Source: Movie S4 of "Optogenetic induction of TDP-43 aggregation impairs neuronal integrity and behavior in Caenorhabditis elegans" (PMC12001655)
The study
The authors build C. elegans strains that express, in all neurons, human TDP-43 fused to mCherry and to the light-responsive plant domain Cry2olig (opto-hTDP-43). They keep worms in the dark or under blue light and test protein distribution, neuron structure, movement and sensory behaviour.

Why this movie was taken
It belongs to the mechanosensory (gentle touch) test and is the wild-type (N2), blue-light condition. These worms carry no opto-hTDP-43. They were exposed to blue light (475 nm LED) for 72 h starting from the L4 stage; companion movies show wild-type worms kept in the dark and opto-hTDP-43 worms in the dark or after light. The view is a single panel without fluorescent markers: a larger worm, with smaller worm-like objects elsewhere in the field. A thin tool reaches in from the lower right in the first frame; the available text does not describe it. No clock, label or scale bar is visible, and frame interval and scale are not stated.

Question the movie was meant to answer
How, if at all, does a wild-type worm respond to gentle touch after 72 h of blue light?

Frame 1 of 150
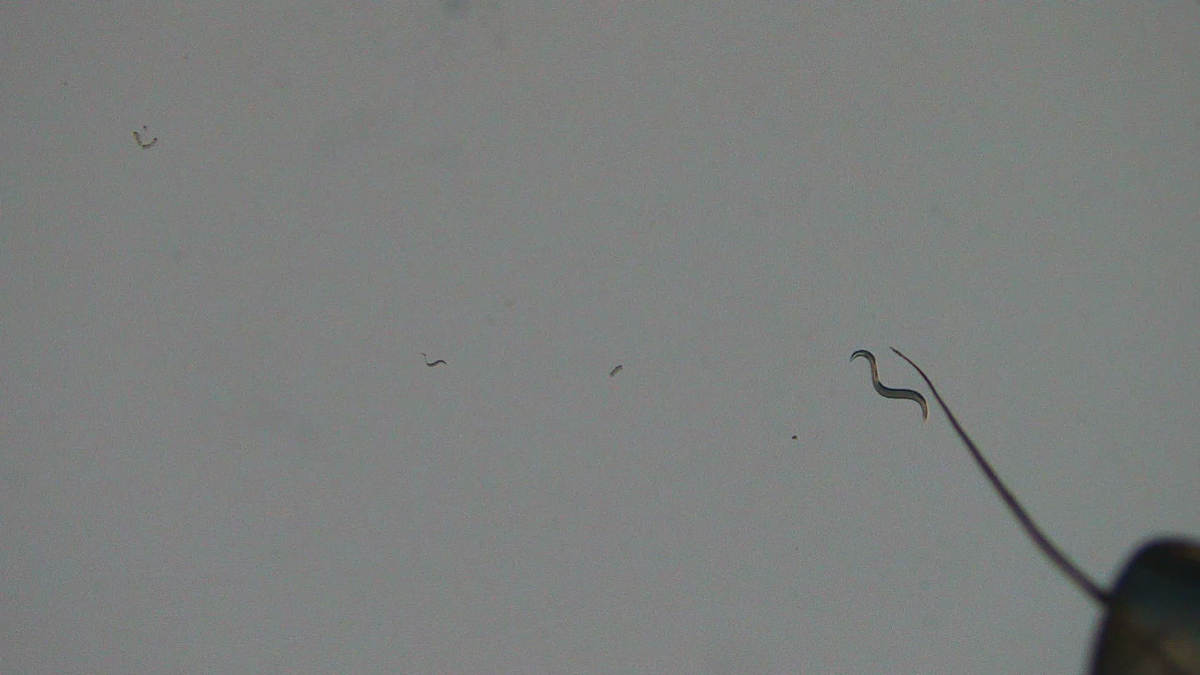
The adult wild-type worm is a compact touch-to-movement circuit, and here it appears to be at rest or crawling just before a test stimulus. From other work, six touch receptor neurons run beneath the cuticle: ALML, ALMR and AVM cover the front half, PLML and PLMR the rear, and PVM contributes little to the behaviour. Gentle pressure opens their MEC-4/MEC-10 sodium channels. Anterior touch then drives reversal through AVD and AVA and the A-type motor neurons, while posterior touch drives forward acceleration through PVC and AVB and the B-type motor neurons.

The hair-like tip, probably an eyelash pick, lies beside the body with a visible gap, so no touch has yet been delivered in this frame. The worm holds smooth, alternating bends, as expected when dorsal and ventral muscles contract in opposition, so body-wall muscle tone and coordination look grossly intact after 72 h of blue light. A single frame cannot show whether it is moving, and I cannot confidently tell head from tail. The much smaller worm-like bodies are probably its larval progeny or siblings' offspring.

Without opto-hTDP-43, this animal tests whether light alone blunts touch sensing or the escape it should trigger.

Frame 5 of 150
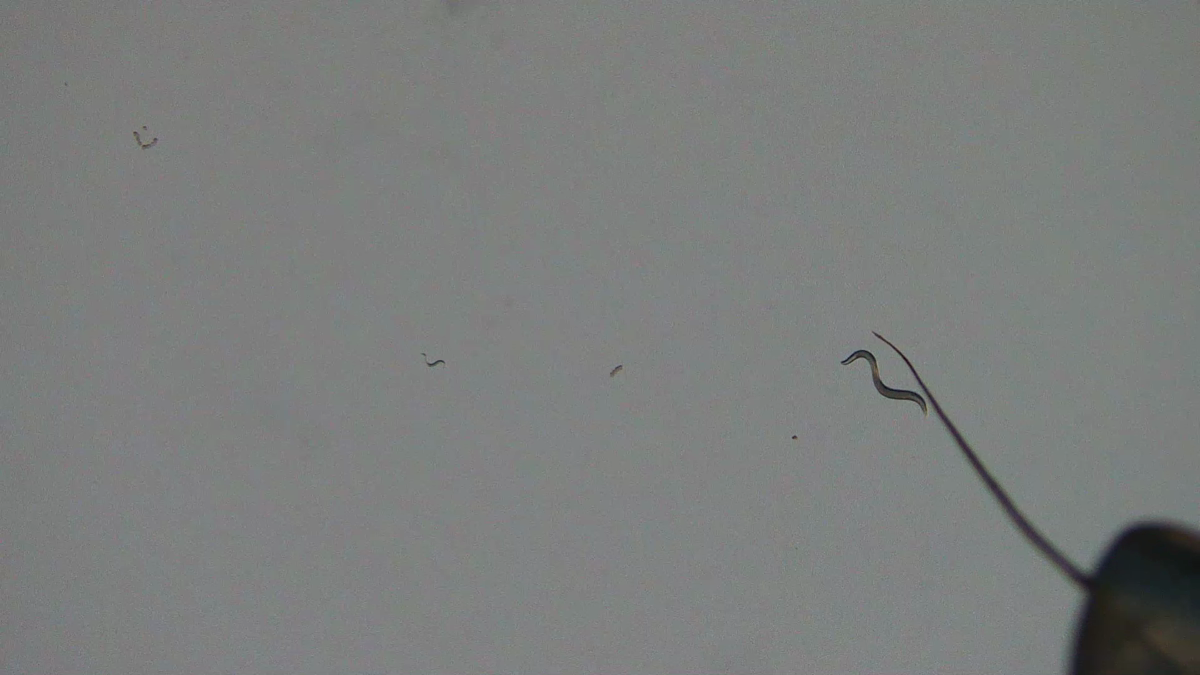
The worm is crawling, not resting, and its motor circuit is propagating bends along the body before any clear touch by the hair tip. The end farther from the tool handle swings out of its tight curl and extends forward, while the opposite end draws up along the existing track. The bends between them stay almost fixed on the substrate, so the body slides through its own curves with little slip. This is how alternating dorsal and ventral muscle contraction becomes thrust on agar.

The leading end is probably the head and this is probably forward crawling, which in other work is driven by AVB and the B-type motor neurons. A slow reversal would look similar, since the head is still not certain.

The hair advances alongside the worm. Its tip stays clear, but its shaft now lies very close to the trailing end, so light contact there cannot be excluded. The movement started before that approach and shows no obvious surge, so it looks spontaneous and not touch-evoked.

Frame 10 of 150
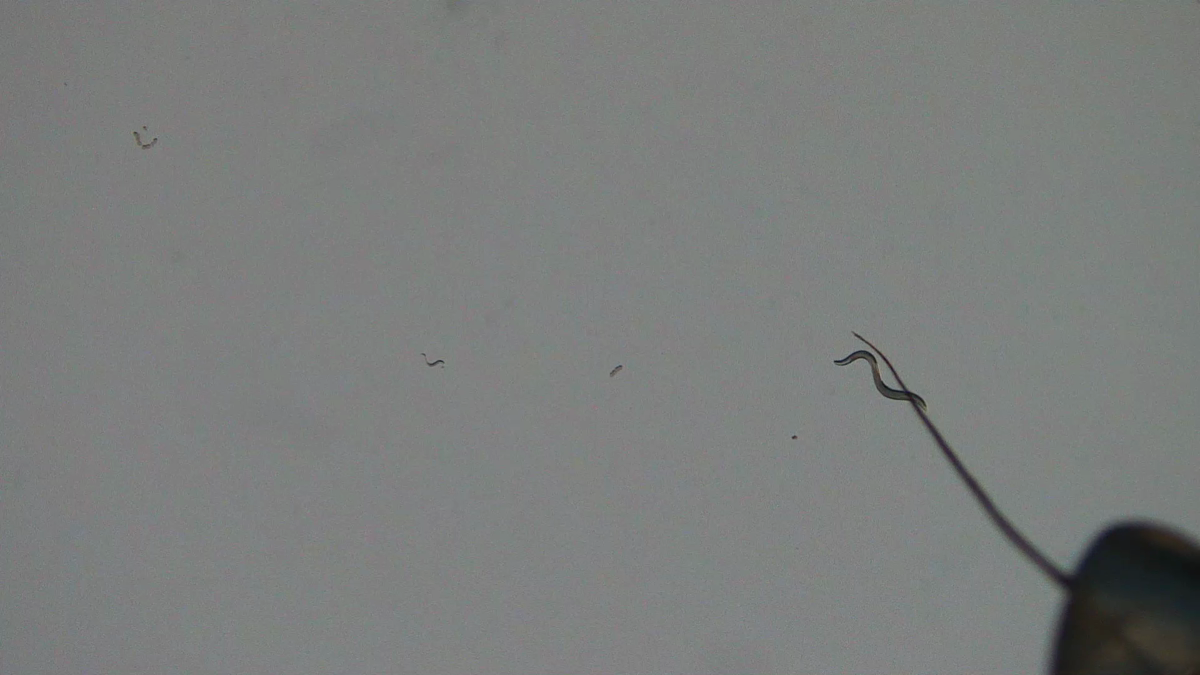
The worm keeps crawling slowly in the same direction, so its motor circuit has neither reversed nor visibly sped up. The leading end advances by only a small fraction of a body length and its final bend opens out, while the trailing end draws up into the bend ahead of it. The midbody curves hold their places, so the same travelling pattern of muscle contraction is still pushing the body along its track.

The hair shaft now crosses over the trailing end and lies close to the midbody bend. The body is not visibly dented or pushed aside, so the hair may be hovering just above it or resting too lightly to indent the cuticle. If the trailing end is the tail, as its finer taper suggests, effective contact there should excite PLM and, through PVC and AVB, speed up forward crawling. The absence of a surge probably means that no adequate stimulus has arrived, and it is not yet evidence of touch insensitivity after blue light.

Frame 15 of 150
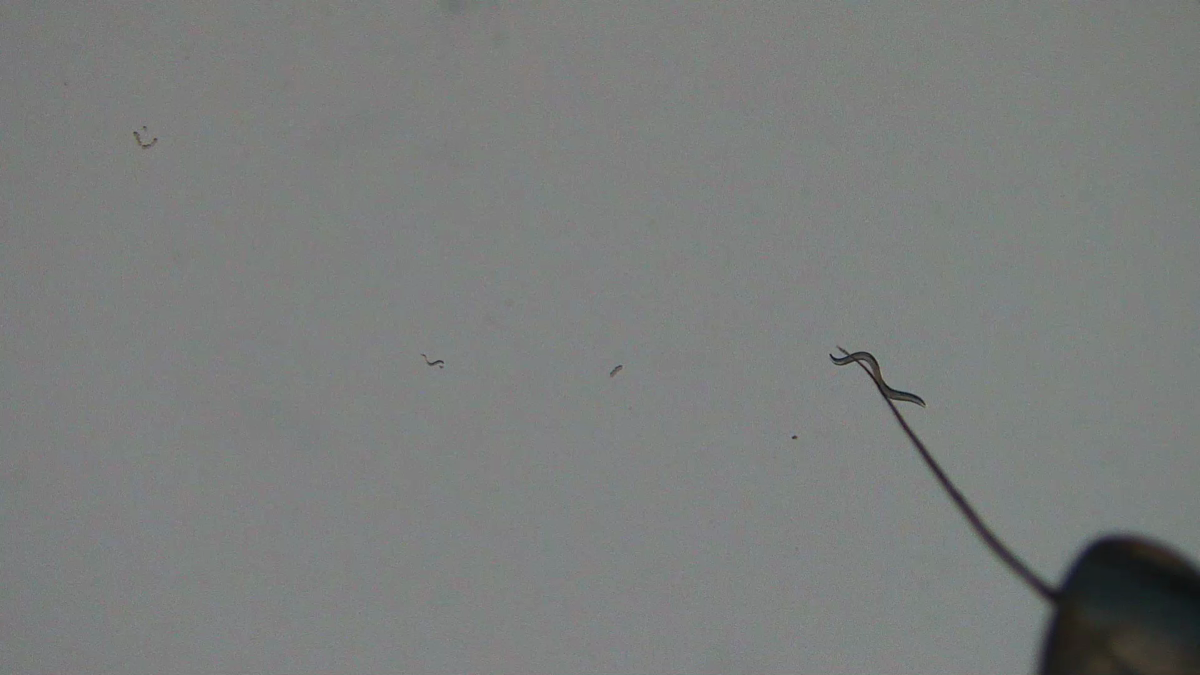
The worm's forward drive is now weak. The leading end moves ahead only slightly and the trailing end stays almost in place, straightening its last small hook, so little of the muscle activity becomes travel. The leading tip bends sharply toward the side where the hair tip lies. This looks like an ordinary head swing, which in other work is produced by head and neck motor neurons and their muscles, though a response to the approaching hair is possible.

The hair has meanwhile swept across the midbody and now crosses the presumed front half, where ALM and AVM would sense pressure. Effective contact there should drive AVD and AVA and start a reversal, but the body has not backed up along its track. It also shows no dent or sideways push, so the hair may still be just above the cuticle. The slowing could be an early pause before reversal or simply spontaneous, and these frames cannot separate the two.

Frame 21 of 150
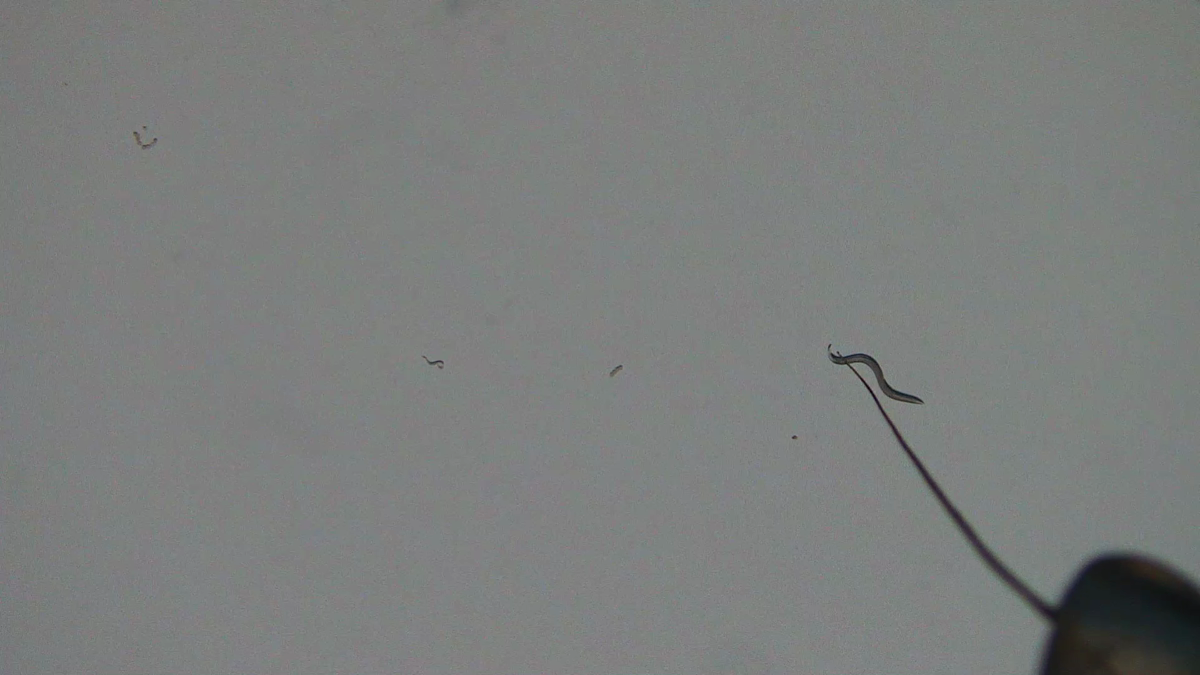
The worm keeps crawling forward weakly, at roughly half its opening pace: the body slides ahead by four to five percent of body length through bends that stay close to their track. The head meanwhile curls further into a hook, so head and neck muscles are starting the next bend while the wave behind them still gives a little thrust. No reversal has begun, and the earlier slowing has not turned into backing up.

The hair now leaves the midbody and rear and lies only across the neck, just behind the leading tip. Its shaft is in sharper focus than before, so it probably lies in the plane of the worm. A light stroke there would load the anterior field of ALM and AVM, which in other work extends from nose to midbody and drives reversal through AVD (PMC4281349). Contact close to the nose could also recruit FLP and ASH. The body is neither dented nor visibly dragged as the hair slides, so effective pressure is still unproven. The deepening hook could be an ordinary head swing or an early response to contact.

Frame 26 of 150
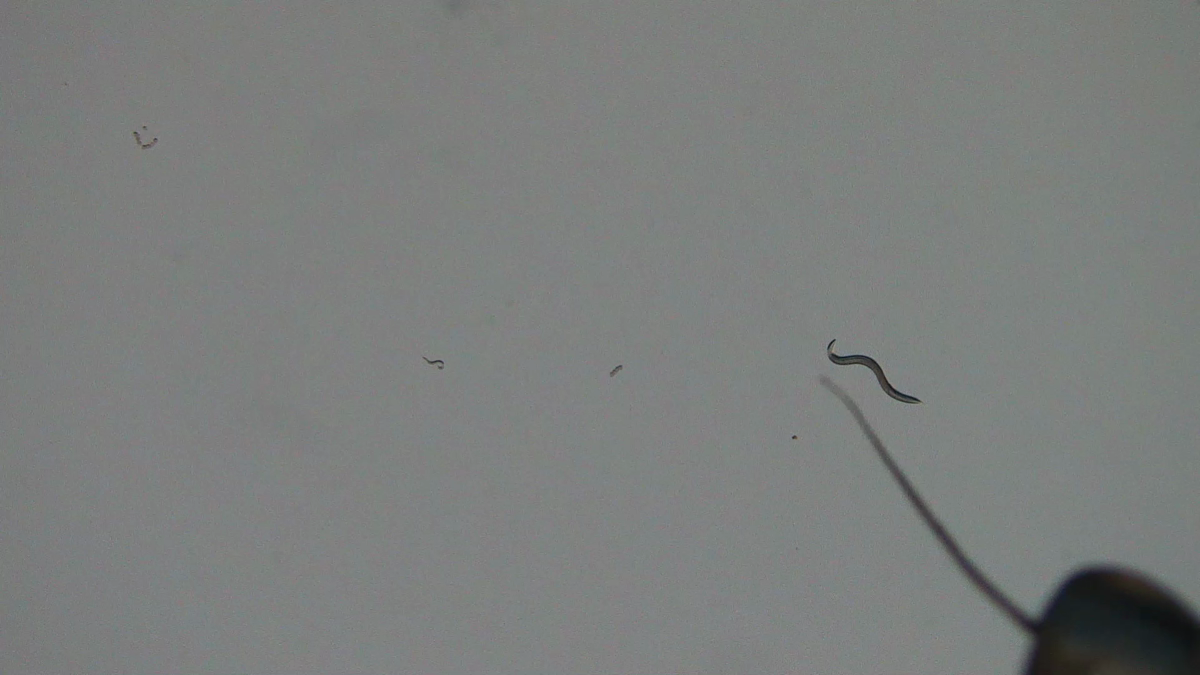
The worm is still creeping forward under the hair and has not launched an escape. The body slides ahead by another three to four percent of body length, and the hooked end lengthens and curls over as it advances, so its muscles go on building the same bend while thrust from behind stays weak.

The hair stays sharp as it draws back across the neck just behind the hook, then blurs as it lifts clear. This makes a light stroke on the cuticle likely. The cuticle shows no dent, so MEC-4/MEC-10 channel opening remains unproven, but a light stroke need not leave a visible dent.

The hooked end has a dark tip with a pale stretch behind it, probably the pharynx ahead of the darker intestine, while the other end tapers to a fine pale spike. The hook is therefore probably the head, and this crawl is forward movement under AVB and B-type motor neurons. A stroke here should load ALM and AVM and drive the worm back through AVD and AVA. That has not happened yet, so the response is either absent or still to come.

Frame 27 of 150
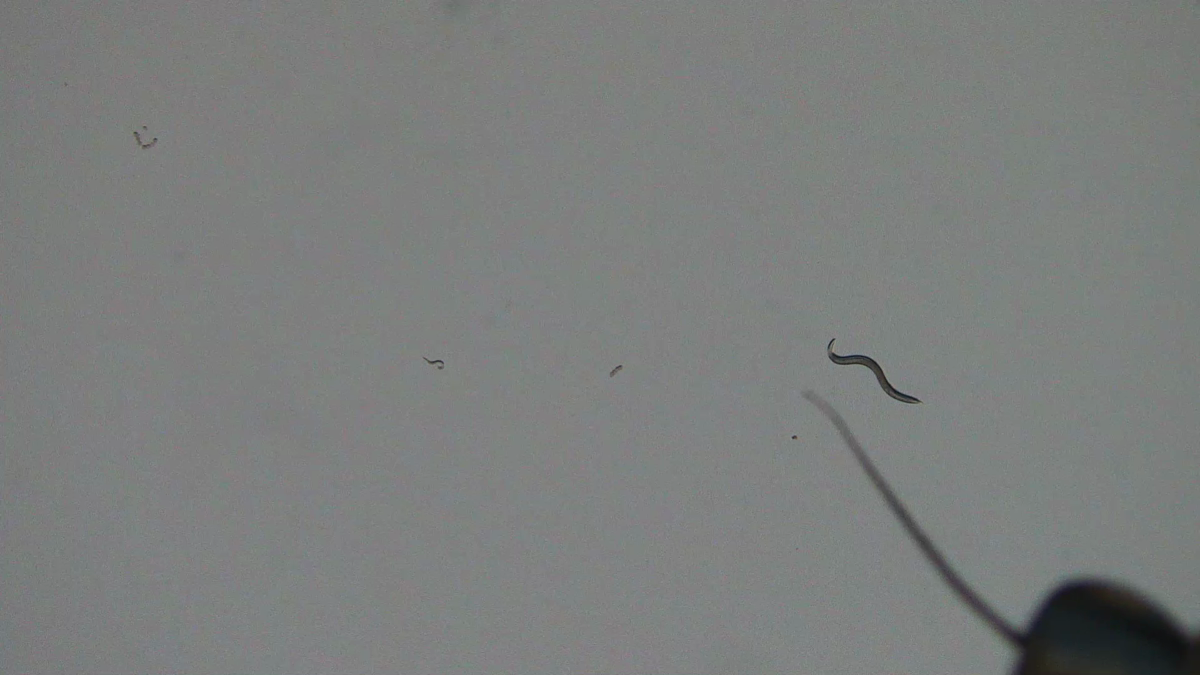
The worm's forward crawl stops: over this single-frame step both ends and all the main bends hold their positions, whereas the body had still been creeping ahead under the hair. Its muscles keep the hook and the alternating bends, so tone persists while thrust disappears. Neither a reversal nor a forward acceleration has begun.

The hair withdraws further and its tip stays blurred above the agar plane, so the worm is now free of contact and any later movement would follow the stroke rather than occur under it. In other work, touch receptor neurons respond at both the onset and the offset of pressure and adapt quickly (PMC6692131). A halt just after the stroke is therefore what an activated anterior circuit might produce, as forward drive falls before backward drive takes over, but a spontaneous pause looks the same. One frame is too short to show whether touch sensitivity is reduced after blue light.

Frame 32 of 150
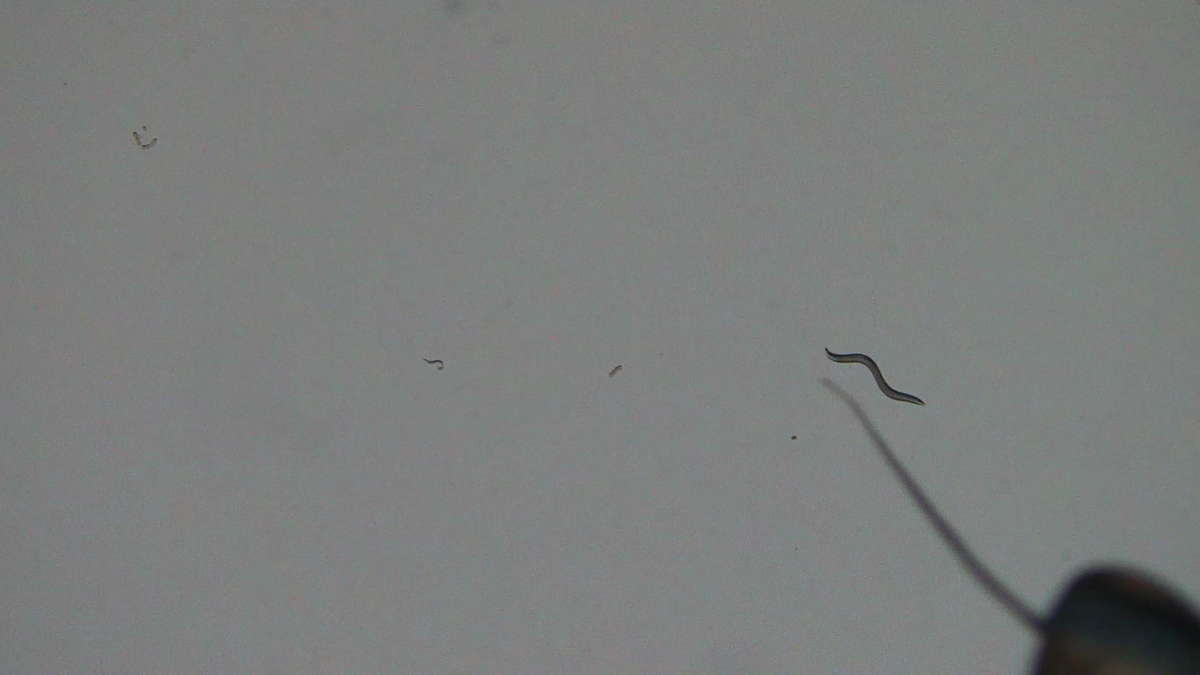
The worm now reverses direction and backs away from the stroked head. The hook unrolls and the head draws in toward the first body bend, while the tail edges outward; the body slides back by about five percent of body length through midbody bends that barely shift. This is backward propulsion along the existing track, together with relaxation of the muscles that held the hook.

The change begins within a frame or two of the hair leaving the neck, and the pace at once slightly exceeds that of the forward creep before it. Its timing and direction fit an anterior touch response, with ALM and AVM acting through AVD and AVA on the A-type motor neurons. It is modest rather than brisk, however, so a spontaneous reversal cannot be excluded.

The hair dips near the agar clear of the worm, then lifts and returns toward the head without reaching it, probably preparing a second stroke. The reversal therefore starts without any new contact, and it shows that the worm can still switch from forward to backward drive after blue light.

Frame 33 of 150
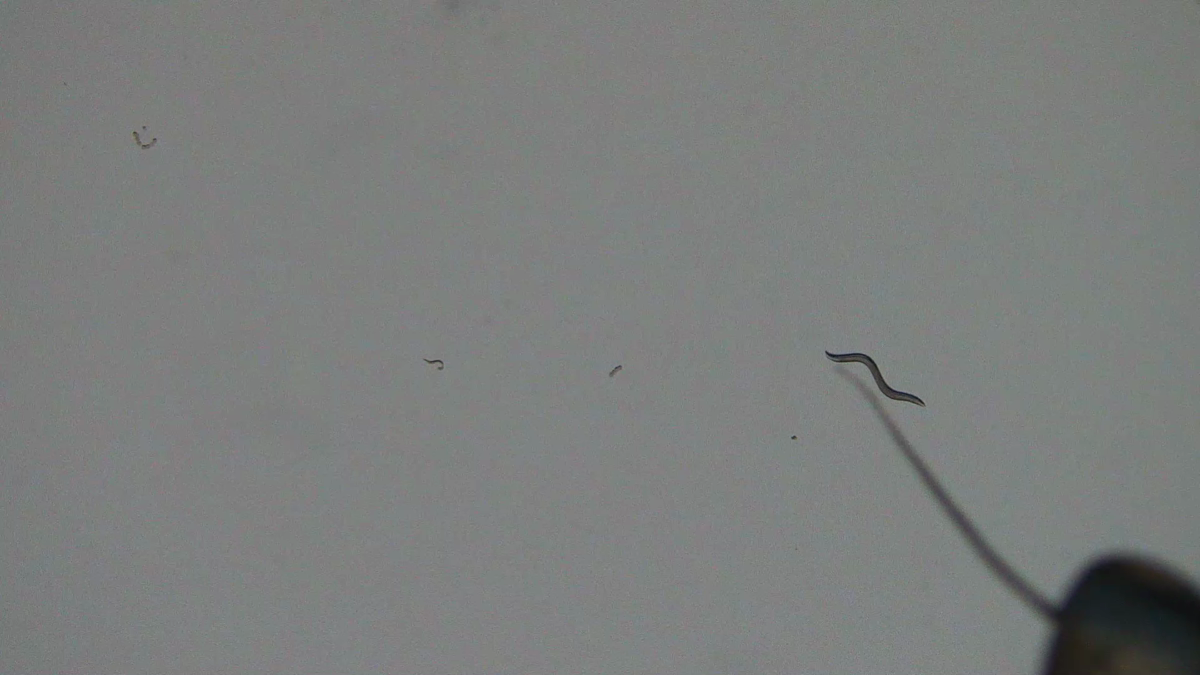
The worm goes on backing away from the stroked head at the pace of the last few frames, about one percent of body length in this single step. The head swings slightly further toward the body line as its hook loosens, while the tail and the main bends shift only a little. This is a continuation of the reversal already under way, and no escape surge has begun.

The hair now comes up beside the head, but it is strongly blurred, probably because it hovers well above the agar. The cuticle shows no dent and the head is not pushed aside, so the touch neurons there have probably not been loaded a second time. The movement therefore owes nothing to a second stroke, and any sudden acceleration away from the head after this would be easier to credit to one.

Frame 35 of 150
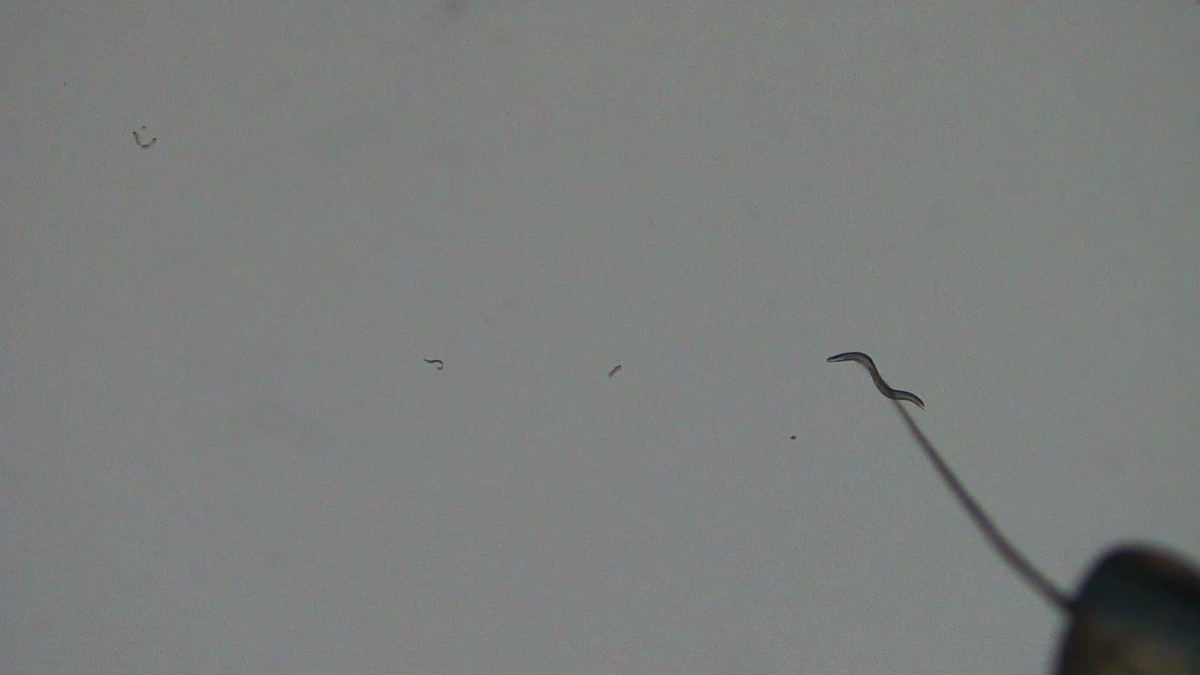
The worm's reversal continues while its front end is reshaped. The head uncurls fully and its tip swings to the opposite side, the bend behind it shifts toward that tip, and the bend near the tail deepens. In a reversal, alternating dorsal and ventral contraction runs from tail to head and pushes the worm backward; here AVA and the A-type motor neurons probably drive it. Travel over these two frames is only about three percent of body length, and much of that comes from the swing of the head, so this is more reshaping than an escape run.

The hair sweeps over the midbody and neck, but it stays out of focus compared with the first stroke, so it is probably held above the worm. The cuticle is not dented and the body is not pushed along with it. The swing also began before the hair reached the body. It is therefore best read as a continuation of the reversal that followed the first stroke, with a second touch unlikely to have added much.

